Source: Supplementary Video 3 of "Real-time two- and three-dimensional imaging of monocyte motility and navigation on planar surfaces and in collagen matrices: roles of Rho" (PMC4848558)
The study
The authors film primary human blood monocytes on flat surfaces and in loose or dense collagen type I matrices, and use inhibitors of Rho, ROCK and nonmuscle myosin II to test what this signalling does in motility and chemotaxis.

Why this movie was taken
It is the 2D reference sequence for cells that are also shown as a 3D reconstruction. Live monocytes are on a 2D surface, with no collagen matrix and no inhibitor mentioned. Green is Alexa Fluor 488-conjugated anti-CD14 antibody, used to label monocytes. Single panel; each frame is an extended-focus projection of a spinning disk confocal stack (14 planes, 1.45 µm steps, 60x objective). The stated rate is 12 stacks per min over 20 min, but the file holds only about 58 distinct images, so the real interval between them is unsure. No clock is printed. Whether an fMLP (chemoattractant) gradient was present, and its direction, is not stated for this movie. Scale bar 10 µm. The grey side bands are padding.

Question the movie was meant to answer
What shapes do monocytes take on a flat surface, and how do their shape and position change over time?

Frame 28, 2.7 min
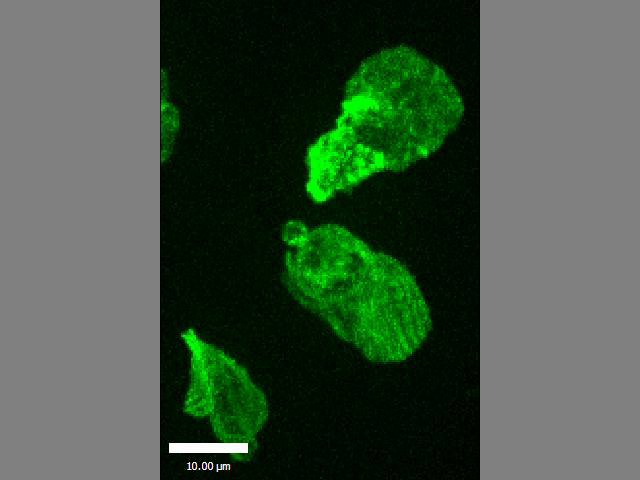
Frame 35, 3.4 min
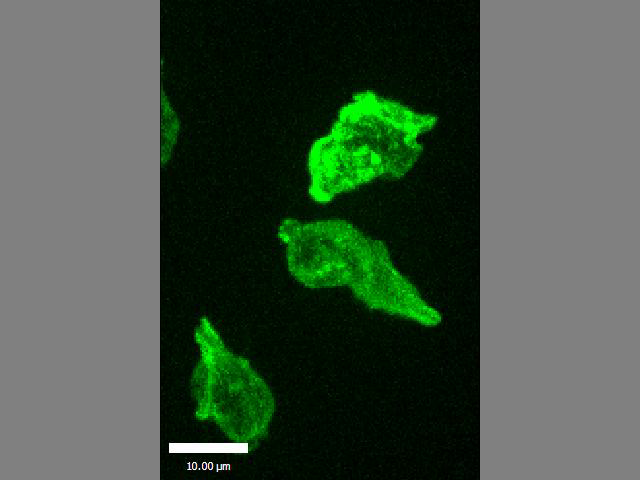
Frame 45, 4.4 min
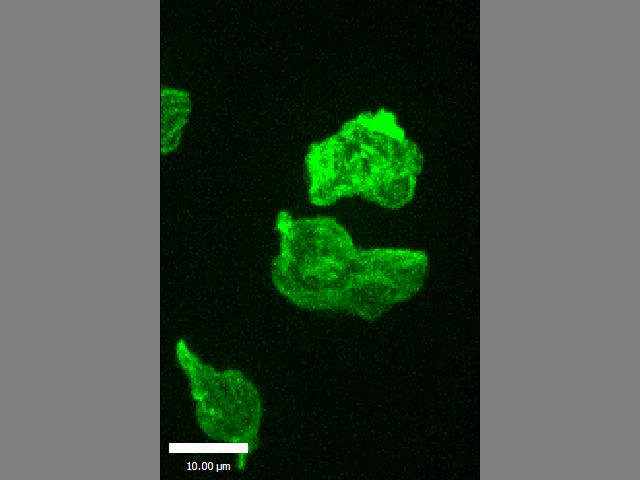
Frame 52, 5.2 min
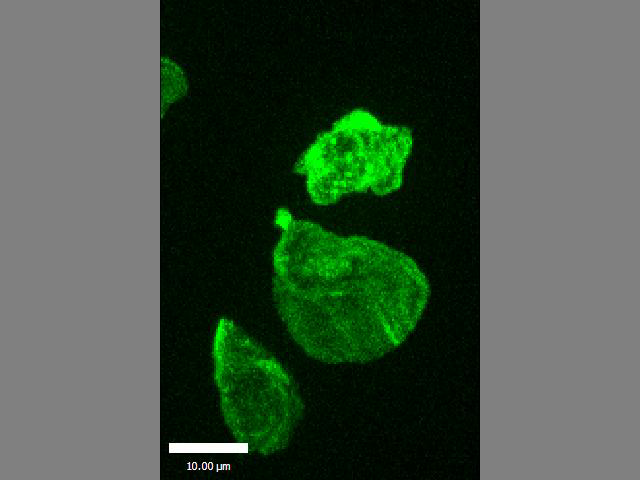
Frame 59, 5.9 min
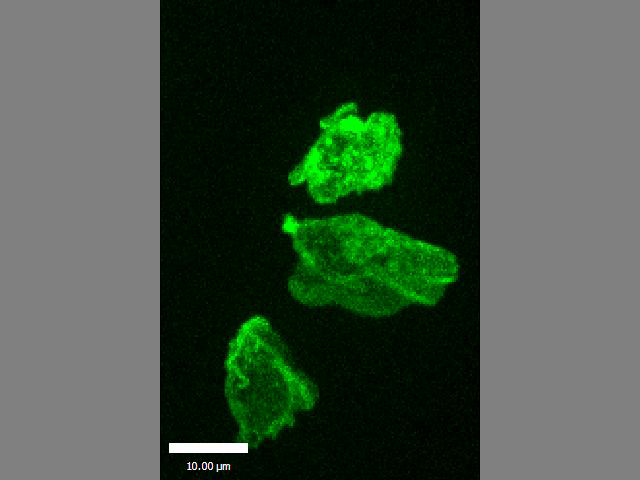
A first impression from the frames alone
A broad free-standing lamella swings through the edge-on position like a sail and opens out again. Frames: the ribbed fan (2.7 min) narrows to a point (3.4 min), then to a thread about 1 µm wide (3.9 min), then reopens as a ribbon (4.4 min) and a full fan (5.2 min). The earlier notes report that the 3D reconstruction of the same stacks shows a tall upright sheet at the thread stage. Known: leukocytes can make free-standing lamellae on glass. Inference: the sheet is stiff enough to turn as a unit, so much apparent front switching on a flat surface is hinge rotation and not loss and regrowth of actin. What drives the hinge is unexplained: uneven growth on the two faces, basal myosin, or passive flow are all possible. In 2D tracking this would be scored as collapse and re-protrusion.

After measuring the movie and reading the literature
Monocyte sheet tips upright, then falls back
In one monocyte, a broad front sheet that seems to shrink to a thread and regrow had mostly tipped upright and fallen back within about 35 seconds, a view effect the authors already showed for this same cell.

What could not be tested comes first. The raw stacks are not available, the driver of the movement is untested, and the surface ribs could not be followed through the event. All numbers come from one event in one cell.

Monocytes in this movie carry a broad thin sheet at the front. The first reader saw the middle cell's sheet narrow to a thread and open again, and read this as a sail turning rather than a protrusion lost and rebuilt. The sequence is real: the cell's outline from above drops from 227 to 127 µm² and returns to 284 µm², while its length hardly changes.

The clock needs correcting. The file holds 58 distinct images, and Figure 3C prints 55 s on the thread and 75 s on the reopened fan. The interval is 5 s, so the swing takes 35 s.

Video S4 shows the same stacks obliquely. At the thread stage it shows a tall, broad sheet, and the front area in that view peaks at 81 µm². Corrected for a camera angle inferred from the drawn grid, that is about 145 µm², close to the 134-171 µm² before and 163 µm² after. In single steps edges moved at 55-66 µm/min, against a growth rate of 11.9 µm/min published for sheets of HL-60 cells. Collapse and regrowth is unlikely as the main cause here.

Two parts of the reading do not hold. 'Swings through' is probably wrong: the fitted lean rises from 25-30° to about 75° and comes back to 29°. 'Turns as a unit' is too strong: the flat-sheet fit gives unsteady areas (about 180-253 µm²) in the upright phase, the sheet twists, the ribs differ afterwards, and projected signal fell 44%. Tilting is combined with some remodelling.

The same cell narrows twice more by eye. Another control movie shows an upright ridge, and a ROCK-inhibited movie shows fan and comma shapes, but too slowly sampled to show a swing. No full swing was measured outside this cell.

The main idea is not new. The authors show this cell at these moments, say fan shapes are tilted sheets and comma shapes are sheets rotated towards the orthogonal plane, and warn that flat projections cannot reveal it. Free-standing lamellae are also described in HL-60 cells. What this check adds is small: true timing, a rough area balance, and a probable up-and-back direction.

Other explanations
1. True collapse and regrowth as main cause: against, tall broad sheet at 55 s (and the authors' own 3D view) and edge speed. About 5%.
2. Reorientation plus real local growth and loss: for, dim new margin at 65-70 s, changed ribs, signal drop (extended focus is not a sum, so weak). Likely contributor, 60%; overlaps with the main explanation.
3. Sheet passes right over to the far side: against, same fitted lean before and after; but this rests on a flat-sheet fit in rendered views. About 20%.
4. Rendering artefact (1.45 µm steps, axial blur): could stretch sheet height by perhaps 1-2 µm (my estimate) but not make a broad sheet from a thread. About 3%.
5. Passive flow, basal myosin or uneven growth as driver: untested. S9 cells in ROCK inhibitor still show fan and comma shapes, but at 2 min intervals and in collagen, so this says little about this event.

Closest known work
PMC4848558 (source, opened): same cell, same event, same reading. Left as new: only approximate area and tilt numbers and the up-and-back direction for one event.
PMC5614560 (opened in passages): nearest other paper. HL-60 cells make free-standing lamellar sheets that project into liquid without touching glass, live about 60 s, grow at 11.9 µm/min, and about 75% end by collapsing into filopodia-like structures. Same: free-standing sheets in fast leukocyte-like cells. Differs: cell type, and the passages read stress growth and collapse, not tilting back and forth.
PMC8042924 and PMC8355319 (search openings only, not opened): lamellar ruffles by lattice light sheet.

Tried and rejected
Projected intensity as a measure of membrane conservation: it fell 44%, but extended focus is not a sum, so not used either way. Automatic segmentation of S4 merged the upper and middle cells; replaced by hand-drawn cuts. Rib texture and coherence as landmarks: could not be tracked through the thread stage, so the landmark test failed to support rigid rotation. Flat-sheet two-view fit: reasonable before and after, fails at 50-60 s. Front regions in the two views were cut by different rules, so areas carry perhaps 20-30% error (my estimate). Top-view segmentation stopped at 95 s when the cell touched its neighbour, so later narrowings were not measured.

